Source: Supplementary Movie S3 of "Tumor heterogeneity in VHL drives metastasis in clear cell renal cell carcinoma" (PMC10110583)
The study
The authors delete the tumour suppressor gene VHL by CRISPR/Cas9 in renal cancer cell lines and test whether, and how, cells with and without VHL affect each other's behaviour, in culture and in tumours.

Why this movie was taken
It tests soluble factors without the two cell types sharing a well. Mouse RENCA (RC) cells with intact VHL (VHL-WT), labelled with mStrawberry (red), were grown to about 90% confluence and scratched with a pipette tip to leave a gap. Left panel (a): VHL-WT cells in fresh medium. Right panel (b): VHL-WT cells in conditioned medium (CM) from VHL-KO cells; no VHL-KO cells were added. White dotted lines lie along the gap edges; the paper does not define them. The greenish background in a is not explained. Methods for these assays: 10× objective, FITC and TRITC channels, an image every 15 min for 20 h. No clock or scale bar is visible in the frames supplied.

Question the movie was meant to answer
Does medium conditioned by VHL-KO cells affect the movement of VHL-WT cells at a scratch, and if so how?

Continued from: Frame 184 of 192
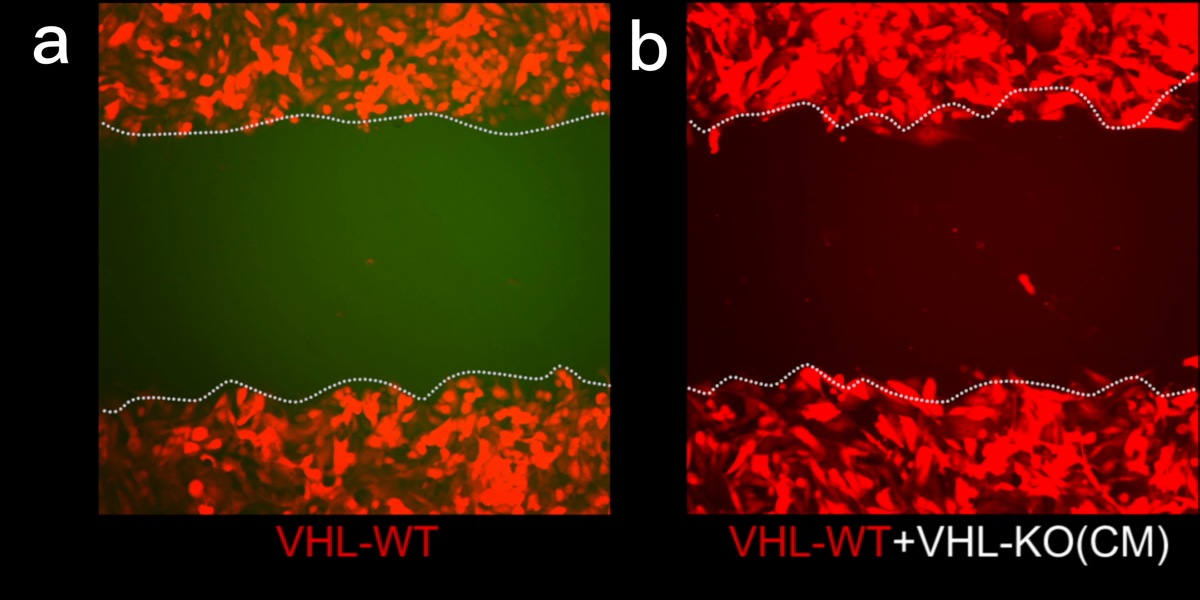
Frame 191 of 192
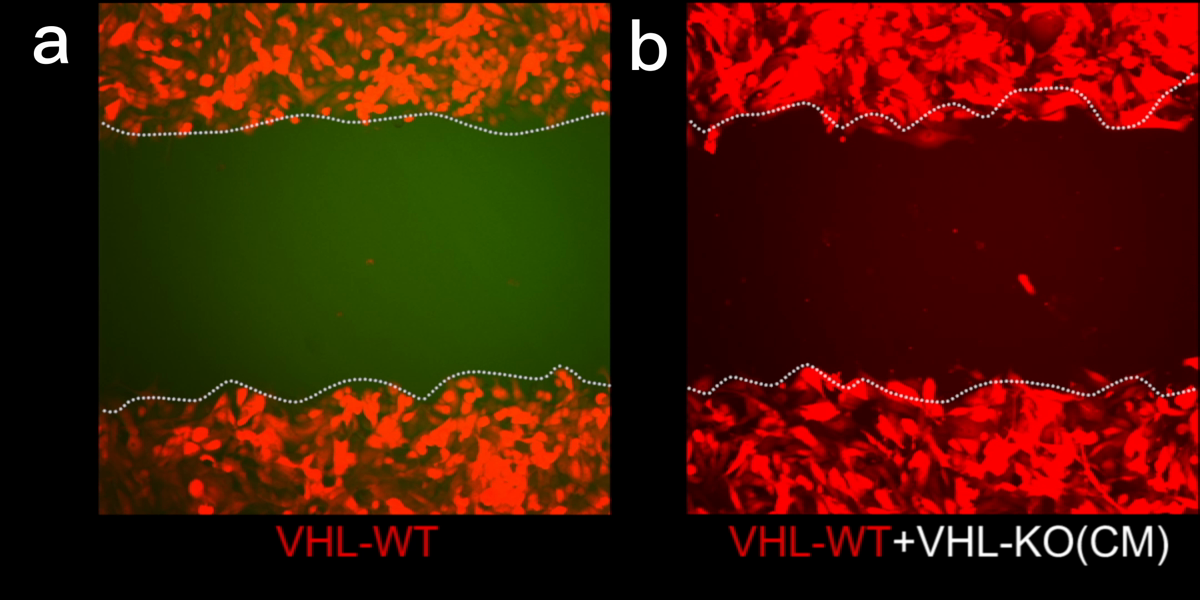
The VHL-WT cell at the end of b's upper margin keeps its new reach over this roughly 45 min interval: its process extends slightly more, then bends and thickens at the tip, which ends about where it began. Adhesions therefore seem to be holding the tip while the cell body reshapes; with only one clear shortening and one re-extension seen, a regular cycle is not established. On the lower margin, a rounded cell that had long sat at the line turns irregular and puts out a small process, which could be spreading or blebbing. The presumed daughters stay elongated and in place.

By the end, cells in b cover about 6% of the original gap, mostly along the upper margin and deepest in its recess, at about a tenth of the gap's width. In a they cover about 1% or less, although a few dim cells keep thin processes in the gap. VHL-KO secretions may therefore encourage spreading of the edge, but they do not drive closure here. With baseline migration this low, inhibition would be hard to see. One field per condition, differing image contrast and no VHL-WT-conditioned medium leave the cause of the difference uncertain, and the responsible factor unidentified.

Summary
VHL-WT cells at a scratch can close it by polarising toward the free space, extending actin-driven protrusions, gripping substrate through integrins and pulling followers along; division can add cells. Here they mostly probed, with a shallow local advance in conditioned medium. Times take the movie's 80 distinct images as 15 min apart.

For the first 2.5 h both edges nearly held, apart from one cell bulging past the lower margin in conditioned medium. By about 5 h that cell had formed a peak, which then kept its foothold with little gain, and cells along the upper margin had begun to cross. From then on the upper edge advanced slowly and steadily: cells filled its deep recess behind an arched front, reaching about a tenth of the gap's width by the end, and a neighbouring cell extended a long arm sideways. Another upper-edge cell extended, shortened and re-extended between about 15 and 19 h, probably because new adhesions failed under contraction. In fresh medium a few dim cells also put out thin processes that lasted for hours, and one bulged repeatedly, but the front stayed put. Both gaps stayed wide open.

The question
The movie answers partly. By 20 h VHL-WT cells in VHL-KO-conditioned medium covered about 6% of the gap, against about 1% or less in fresh medium, clearest along the upper margin in frames 71, 119, 167 and 191 compared with frame 1. Soluble or other released material may therefore modestly promote spreading without any VHL-KO cells present. It does not drive closure. The assay can show much more: in Movie S1, VHL-KO cells alone cover about half their gap and VHL-WT cells mixed with them about a fifth, in recordings with about half again as many images. Other work found that vesicles from VHL-null cells sped gap closure by VHL-positive renal cancer cells at 42 h but not yet at 24 h (PMC10743428), so 20 h may be too short for some signals. The two wells brighten and dim in step, so they were probably imaged together, but the evidence is still one field per condition, with different contrast and cell appearance from the start. The fresh-medium recording also appears to be the VHL-WT one in Movie S1, so the two movies do not give two independent controls. Without VHL-WT-conditioned medium, a VHL-KO-specific factor cannot be separated from general conditioning or altered nutrients.

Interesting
First, mStrawberry signal in the fresh-medium sheets rises nearly threefold while the edges barely move; the empty gap brightens about 1.7-fold. Changing illumination or exposure therefore probably explains part of it, as do the shared jumps, but cells may also be growing or accumulating reporter without migrating. In conditioned medium saturation hides the size of the rise. Confidence in the rise is high, in its cause low. Nuclear counts, EdU labelling and fixed exposure would separate these.

Second, cells in conditioned medium fill the concave recess about twice as deeply as the upper edge advances on average. In other epithelia, concave edges favour contractile, purse-string-like movement and convex ones crawling on lamellipodia (PMC12527913); the smooth arch here fits tension along the edge. Confidence is moderate for the filling, low for its cause. Patterned edges with actin imaging and myosin inhibition would test this.

Third, the lone body in the gap probably divides by about 10 h, and its presumed daughters elongate late without travelling. Another cell deep in the lower sheet probably divides at about 8 h. Poorly spread cells may still proliferate, with adhesion or neighbours needed for movement. Confidence is moderate for division, low for spreading. A histone reporter and substrates of varied adhesiveness would test this.

